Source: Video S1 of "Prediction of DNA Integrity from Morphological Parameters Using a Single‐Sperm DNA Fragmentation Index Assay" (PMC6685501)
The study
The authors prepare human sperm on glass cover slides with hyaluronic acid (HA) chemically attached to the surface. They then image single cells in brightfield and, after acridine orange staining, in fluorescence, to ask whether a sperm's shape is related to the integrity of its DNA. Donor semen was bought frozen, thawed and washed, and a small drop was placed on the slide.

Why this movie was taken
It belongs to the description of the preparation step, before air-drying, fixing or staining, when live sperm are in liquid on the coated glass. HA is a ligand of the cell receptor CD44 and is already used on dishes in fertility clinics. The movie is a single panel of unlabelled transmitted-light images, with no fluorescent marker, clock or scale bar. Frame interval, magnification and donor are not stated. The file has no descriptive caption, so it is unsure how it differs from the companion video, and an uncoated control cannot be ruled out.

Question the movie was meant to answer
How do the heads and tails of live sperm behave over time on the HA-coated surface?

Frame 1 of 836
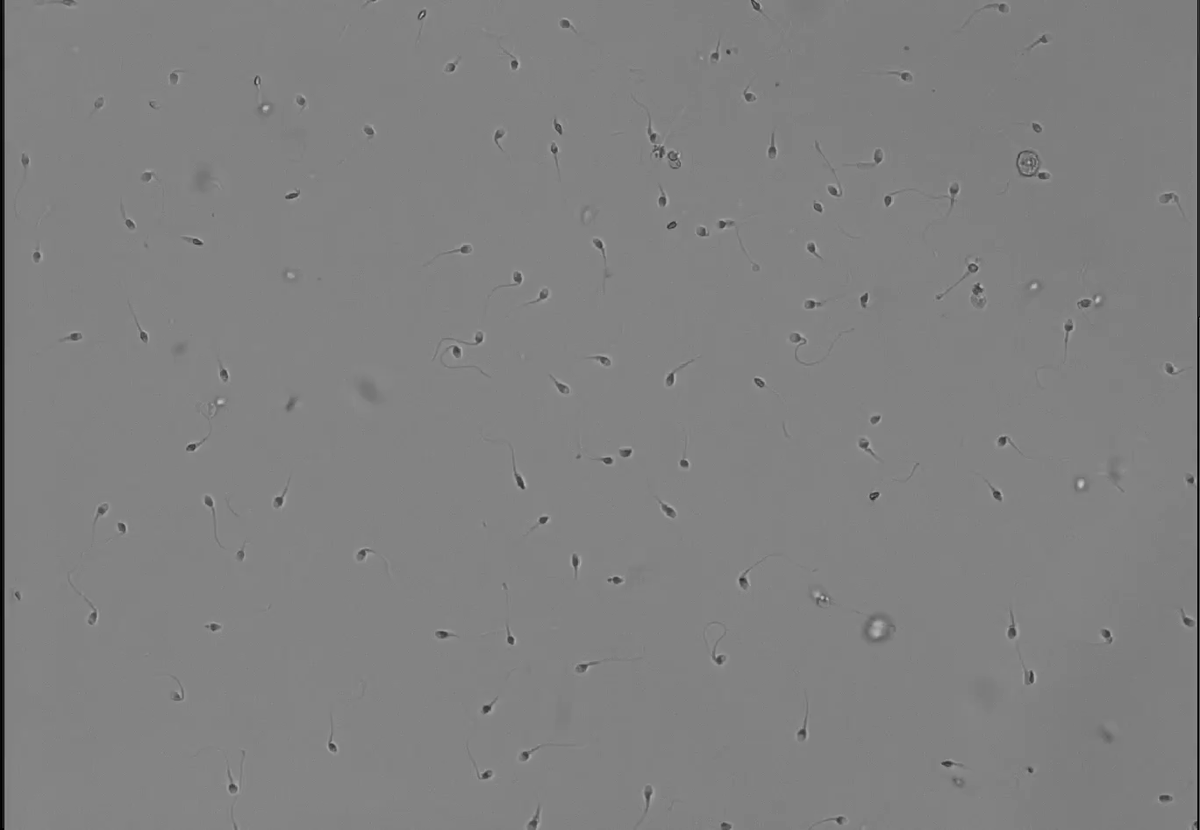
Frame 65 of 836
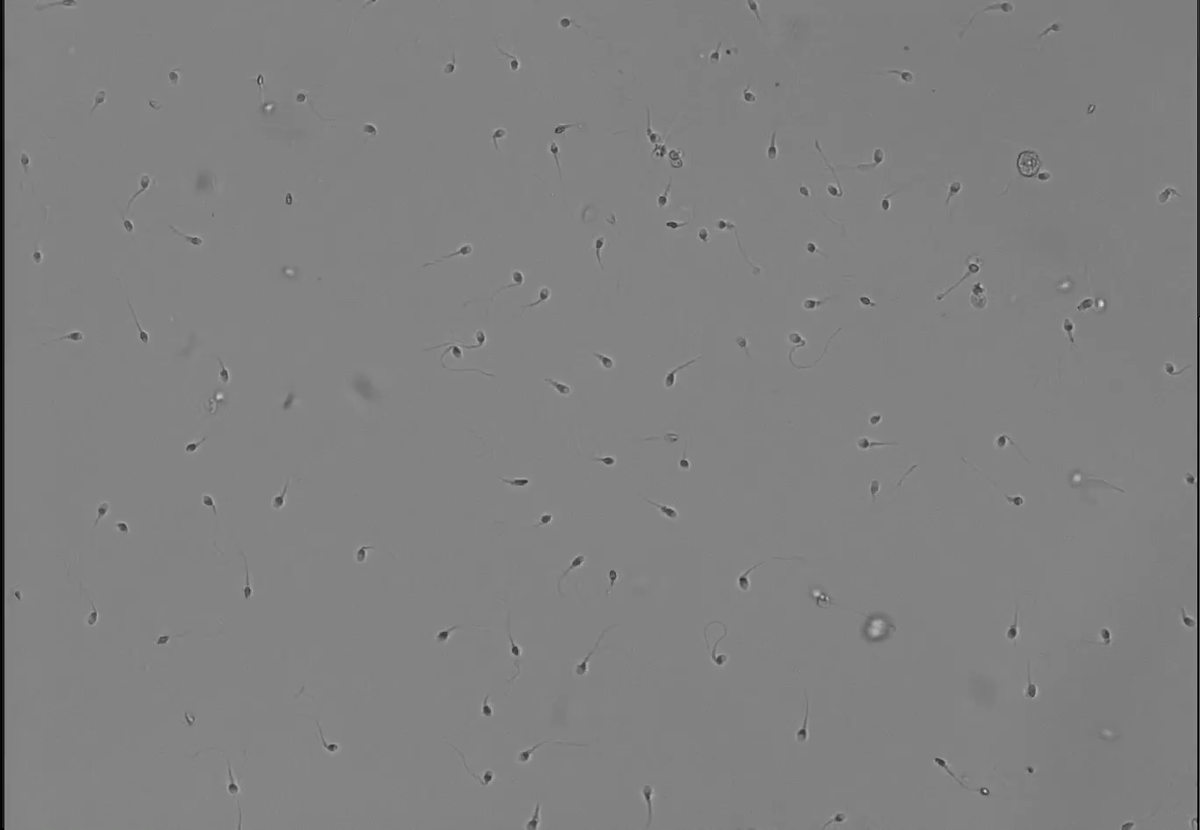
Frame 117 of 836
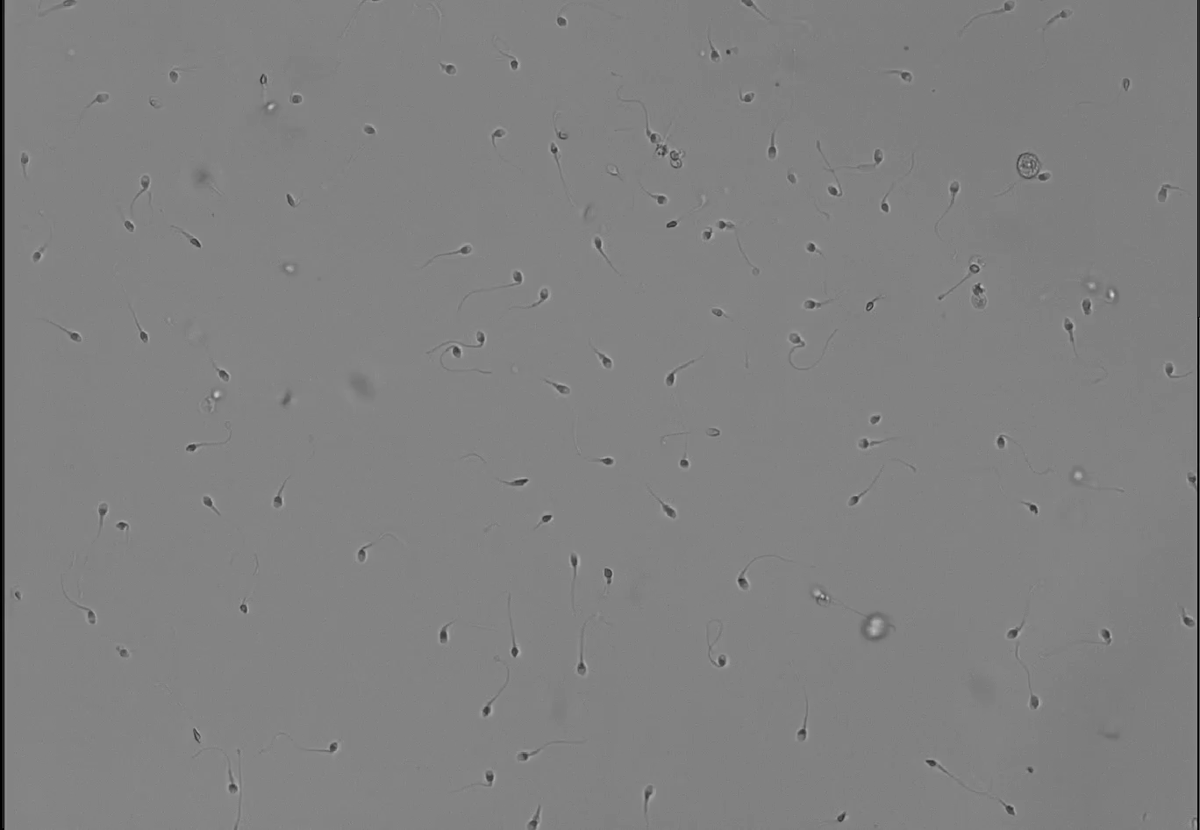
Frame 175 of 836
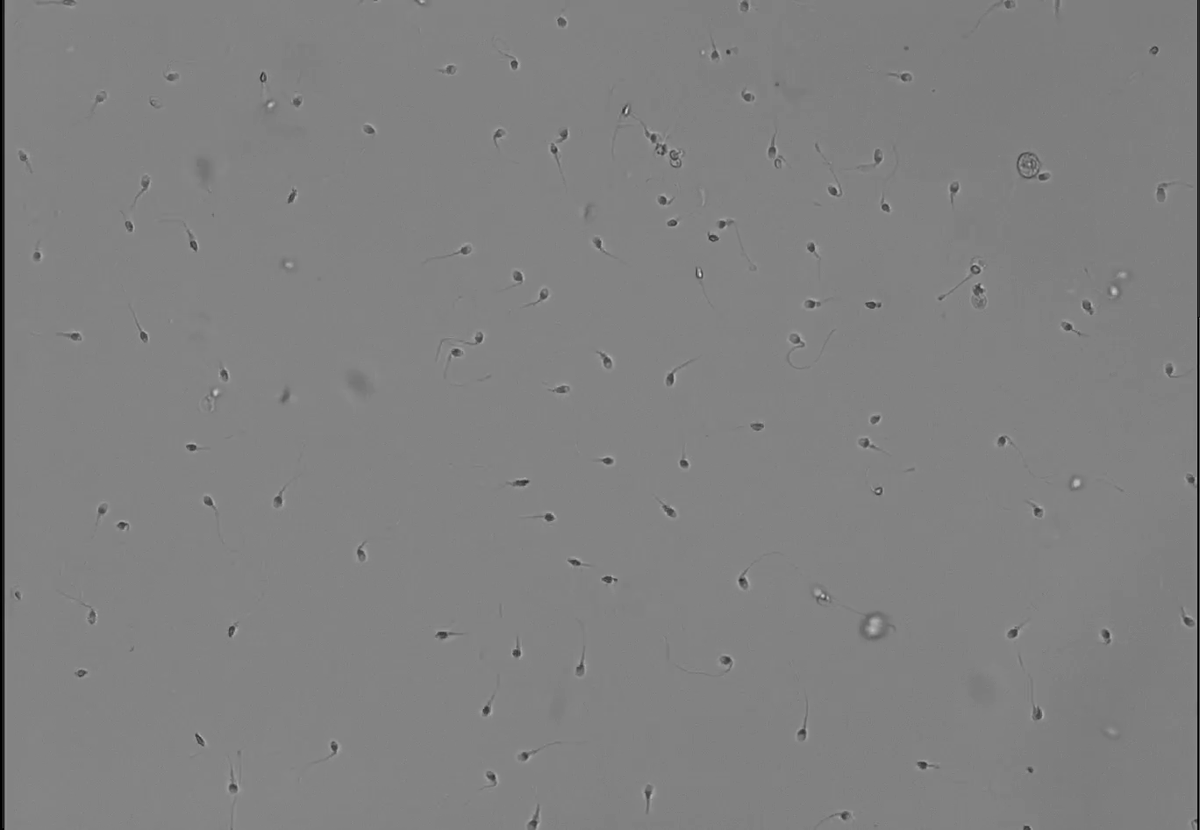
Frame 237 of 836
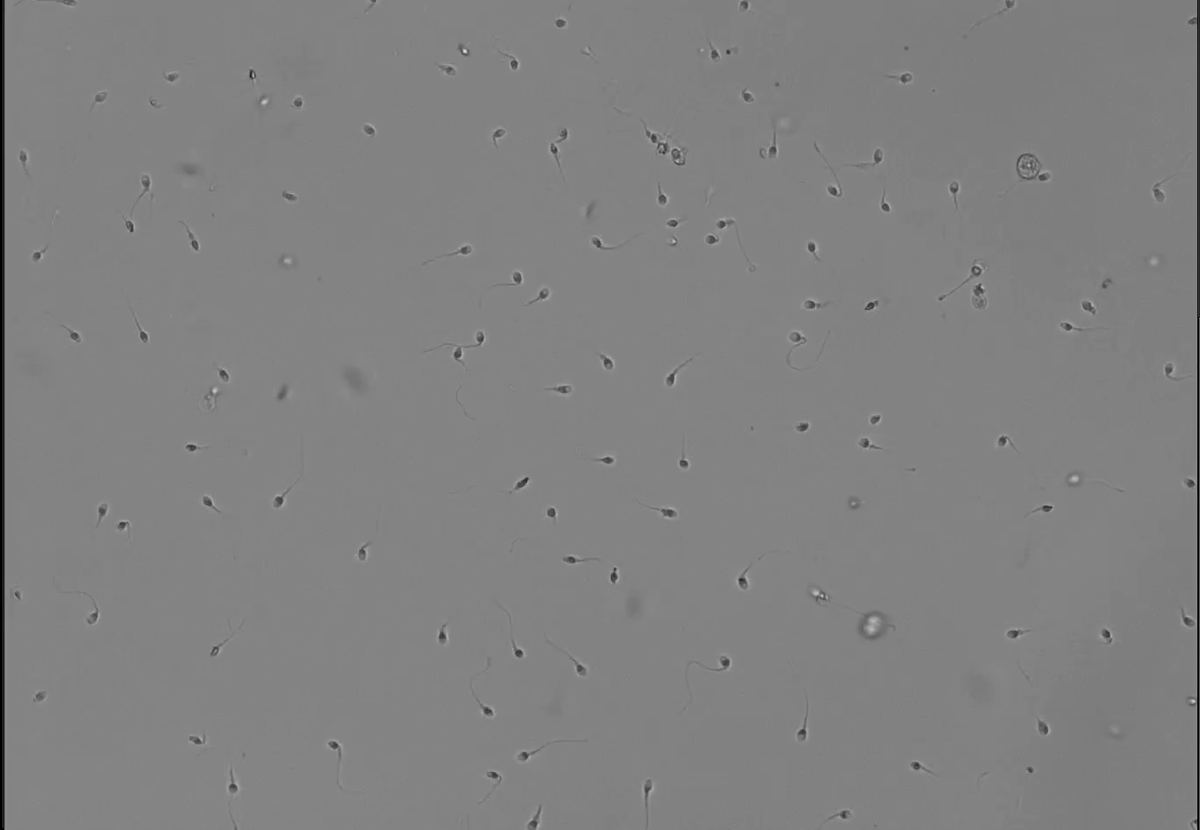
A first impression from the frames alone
Two held sperm turn slowly through most or all of one revolution in the same direction. Frames: the bent-neck cell's tail points right at the start, upward by about 310-361, left by about 471-519, down by about 723-739, and right again by 811-835. The sperm to the lower right of the clump goes from tail-down (1-72) to right (191-295), up (501-525), left (644-739) and down-left (811-835). Both turns run counterclockwise as displayed, appear progressive, and take about the whole movie. The notes describe swinging and fast pivoting but not this slow turning. Inference: a small steady asymmetry in the beat, or the bent neck, may give a constant weak torque against a pivot with high rotational drag. Fast pivoting elsewhere would then reflect a looser contact.

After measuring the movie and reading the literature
Some stuck sperm turn steadily about their heads
About a quarter of the tracked human sperm held by the head on coated glass pivot slowly and steadily, mostly but not always counterclockwise in the picture, and among these turners the side to which the neck or tail base leans usually matches the direction of turning.

A sperm held by its head cannot swim away, but a one-sided tail push can turn it. The first reader reported two such cells, and both are real.

The kept frames hold 189 distinct images with at most 0.4 px global drift. The bent-neck cell turns +360 degrees and the second cell +330, counterclockwise as displayed. Neither backtracks after light smoothing and all 12 time blocks advance (by eye 5, 6). The bent-neck cell's centroid circles a fixed pivot at about 8 px. Apparently immobile cells read zero. The reader's refutation, hidden swings or reversals, is ruled out for these two.

They are not special. Of 92 tracked cells, 23 turn steadily: 18 counterclockwise and 5 clockwise (p 0.011), or 14:5 (p 0.064) under stricter tracking. Two of the counterclockwise cells drift as they spin. Another bent-neck cell turns clockwise. In the companion movie, 3 of 6 tracked cells turn counterclockwise, 2 do not turn, and 1 drifting cell turns clockwise; one of those three tracks is weak. The shared direction is a majority, not a rule.

Does a bend set the direction? Among steady rotors, it tends to match. Automated tracing agreed in 16 of 18 traceable rotors (Fisher p 0.008). Mirror-masked visual scoring agreed in 13 of 14 rotors scored as bent (p 0.011), though masking was partial and always guessing counterclockwise gives 10 of 14. Evidence against a general rule is equally clear. Across 45 cells turning at least 20 degrees, only 24 matched (p 1.0), and non-turning cells are just as bent. Straight-looking cells also favour counterclockwise, 12 to 4, and the second named cell is one of them. A bend is therefore neither necessary nor sufficient, and does not explain the majority direction.

The turning is seen; torque from one-sided thrust is inferred. Beat asymmetry, pivot drag and looser contact in fast pivots are untested, because the beat is undersampled and there is no clock. No uncoated control exists.

The source paper says only that bound heads lay flat while tails beat. Figs 1 and 2 and Figs S1 to S3 show stills. Turning of head-tethered human sperm is already published, at up to 0.5 Hz and explained by second-harmonic beating (PMC5680276). Tethered mouse sperm spin in a direction set by head side (PMC4354980). What remains is a new setting, hyaluronic-acid glass, a direction count, and a bend-side match limited to steady rotors. It is a new case of a known kind, of modest interest.

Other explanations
1. Random swings or reversals hidden between sampled frames: excluded for the 2 named cells (12/12 blocks, no smoothed backtracking). About 1%.
2. Drift, image rotation or codec artefact: excluded by drift of at most 0.4 px, still cells, and opposite turners in one field. About 1%.
3. Flow or a vortex: disfavoured, as CW, CCW and still cells share the field; not measured directly. About 4%.
4. Aliased faster rotation: unlikely for the named cells (about 2 deg per image, sharp heads); not excluded for fast cells 47 and 250. About 2%.
5. Temporal (second-harmonic) beat asymmetry without a static bend: a form of the best explanation; the probable one for straight-looking rotors, untested here.
6. Handedness set by which head face lies on the glass, as in mouse: compatible with a CCW excess in bent and straight cells; untestable, since faces and image mirroring are unknown.
7. The bend is a consequence of turning (tail trailing in drag) rather than its cause: possible for weak leans; less likely for kinked necks that keep their shape throughout. Not separately tested.

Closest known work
Nearest: PMC5680276 (passages opened; Nat Commun 2017). Human sperm tethered by the head revolve about the tether at 0-0.5 Hz, varying smoothly, explained by the beat's second harmonic. Same: species, head pivot, net revolution, asymmetric-beat torque. Differs: high-speed imaging, recording chamber not HA glass, temporal asymmetry not a static bend; passages read give no CW:CCW count.
PMC4354980 (passages opened; BMC Biol 2014). Tethered mouse sperm spin CCW or CW according to head sidedness; many spin, some do not. Differs: mouse, loose tether, no HA, no neck bend.
PMC6357160 (passages opened): a tethered mouse sperm with symmetric beat does not rotate; fits the need for asymmetry.
PMC10729817 (passages opened): free human sperm roll CCW about the long axis; a different rotation.
PMC3016298 (not opened): HA-bound sperm morphology.
Left as new: only the occurrence on HA-bonded glass with its count (18 CCW : 5 CW of 23 rotors among 92) and the bend-side match among steady rotors (16 of 18).

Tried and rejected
Moment-axis tracking: 180-degree flips; replaced by polar template matching. First guess at the second cell was wrong; corrected in a check. First automatic lever: faint distal tails, sign table not significant; a near-tail tracing gave 16 of 18 in steady rotors but no sign association over 45 cells. An earlier version of this report used a binomial test against 50% for bend scoring; withdrawn, because most cells turn CCW, and Fisher used instead. Its statement that the target heads stay in place was wrong for cell 30, whose centroid circles a pivot. Speeds in deg/s rejected: no clock. The high-drag and looser-contact ideas were not tested.

